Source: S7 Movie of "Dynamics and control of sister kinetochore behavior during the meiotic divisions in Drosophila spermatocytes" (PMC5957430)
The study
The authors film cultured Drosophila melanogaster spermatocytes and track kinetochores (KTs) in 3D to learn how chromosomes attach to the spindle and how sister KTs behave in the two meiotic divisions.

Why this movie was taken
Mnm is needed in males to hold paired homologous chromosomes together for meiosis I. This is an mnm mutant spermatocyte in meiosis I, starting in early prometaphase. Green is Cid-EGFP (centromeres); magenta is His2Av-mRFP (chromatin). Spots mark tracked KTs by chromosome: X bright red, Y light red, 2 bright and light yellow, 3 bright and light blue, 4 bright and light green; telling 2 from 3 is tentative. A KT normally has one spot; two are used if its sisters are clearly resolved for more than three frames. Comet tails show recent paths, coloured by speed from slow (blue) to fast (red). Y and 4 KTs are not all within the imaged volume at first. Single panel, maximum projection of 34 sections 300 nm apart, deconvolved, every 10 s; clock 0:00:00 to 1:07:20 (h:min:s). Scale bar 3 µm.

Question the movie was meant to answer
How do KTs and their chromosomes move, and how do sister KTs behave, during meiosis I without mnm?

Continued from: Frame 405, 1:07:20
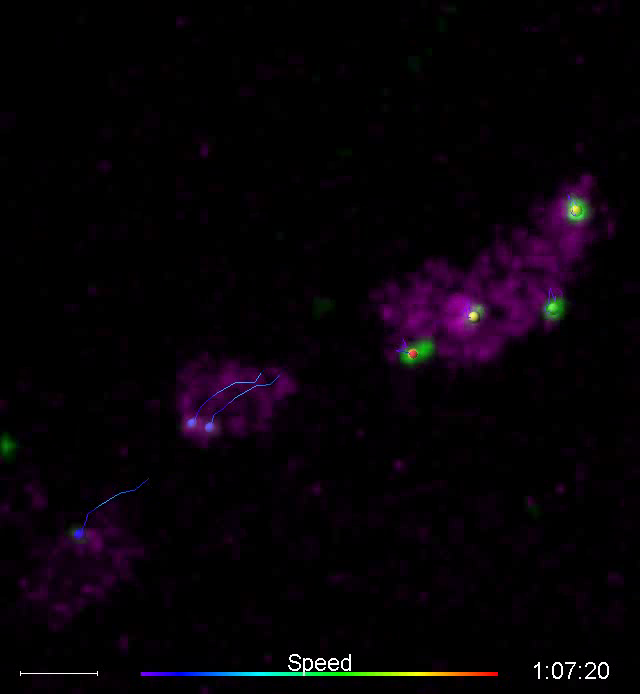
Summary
Spindle microtubules, unlabelled here, move chromosomes through their kinetochores. Normally, homologs linked by conjunction proteins pull against each other, and this tension stabilises attachments to opposite poles. Without mnm, the homologs behaved as independent univalents; the one mass that seemed to hold a homolog pair (chromosome 3) split with the first fast run at 0:02:40. From then to about 0:22 univalents made fast runs with reversals, some over 10 µm in total. Homologs met, parted and swapped sides, probably through repeated loss and recapture of microtubules. Between 0:22 and 0:30 the excursions shortened and the kinetochores gathered in a band without pairing. From about 0:30 upper chromosome 3's centromere stretched intermittently along the probable spindle axis, and it resolved into two sisters by 0:44:10. Lower chromosome 3, one chromosome 2 and Y followed by 0:58:20, suggesting that sister-to-sister tension replaced homolog tension. From about 1:00, single-focus univalents left first. The lagging group then divided, both chromosome 3 homologs going one way and both chromosome 2 homologs the other. Sister pairs stayed together as they closed up, probably through surviving centromeric cohesion.

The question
The movie answers the question clearly for movement and partly for sister behaviour. Univalents first move fast, independently and reversibly (0:02:40–0:22), then settle into small adjustments (0:30–0:58). Fast runs alone are not the defect: in the study's control movie they also occur, but bivalents form a compact plate and anaphase follows about 26 min after nuclear breakdown, against about 60 min of filming here. Sisters begin as one unit, but in at least four univalents they later separate by about 1 µm along the axis (0:44:10–0:58:20), consistent with attachment to both poles. Others leave as single foci (1:00–1:04), and segregation ignores homology (1:07:20). No sister pair was seen to go to opposite poles, in line with earlier work in which chromosome bridges are rare and sisters still co-orient without conjunction (PMC4847790). Limits remain: microtubules are unlabelled, so attachment and tension are inferred; telling chromosome 2 from 3 is tentative; X was lost, so its destination is unknown. Most mnm univalents are reported to settle near the poles before anaphase (PMC6538143), so the central band in this one cell may not be typical.

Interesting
1. Chromatin led the kinetochore as one chromosome 2 moved inward (0:07:40–0:08:00). Forces on the arms may move univalents between kinetochore attachments. Moderate confidence. Test: sever arms with a laser, or deplete chromokinesins, with tubulin labelled.

2. Sister separation came late and at different times: one chromosome 3 first, several others by 0:58:20, and neither chromosome 4 clearly. Sister units may loosen with time, or under intermittent pull, with larger chromosomes perhaps splitting more readily. The timing is fairly sure, the size effect weak. Test: compare many cells, delay anaphase, and measure sister distance with microtubules depolymerised.

3. Sister pairs stretched and then drew together as anaphase proceeded (upper chromosome 3 about 2.5 µm at 1:01:50, 1.3 µm at 1:04 and 0.7 µm by 1:07:20). Protected cohesion may act as an elastic link once one pole's grip weakens. The closing is fairly sure, although projection tilt could contribute; the cause is a guess. Test: remove the cohesion protector MEI-S332, or cut one kinetochore fibre.

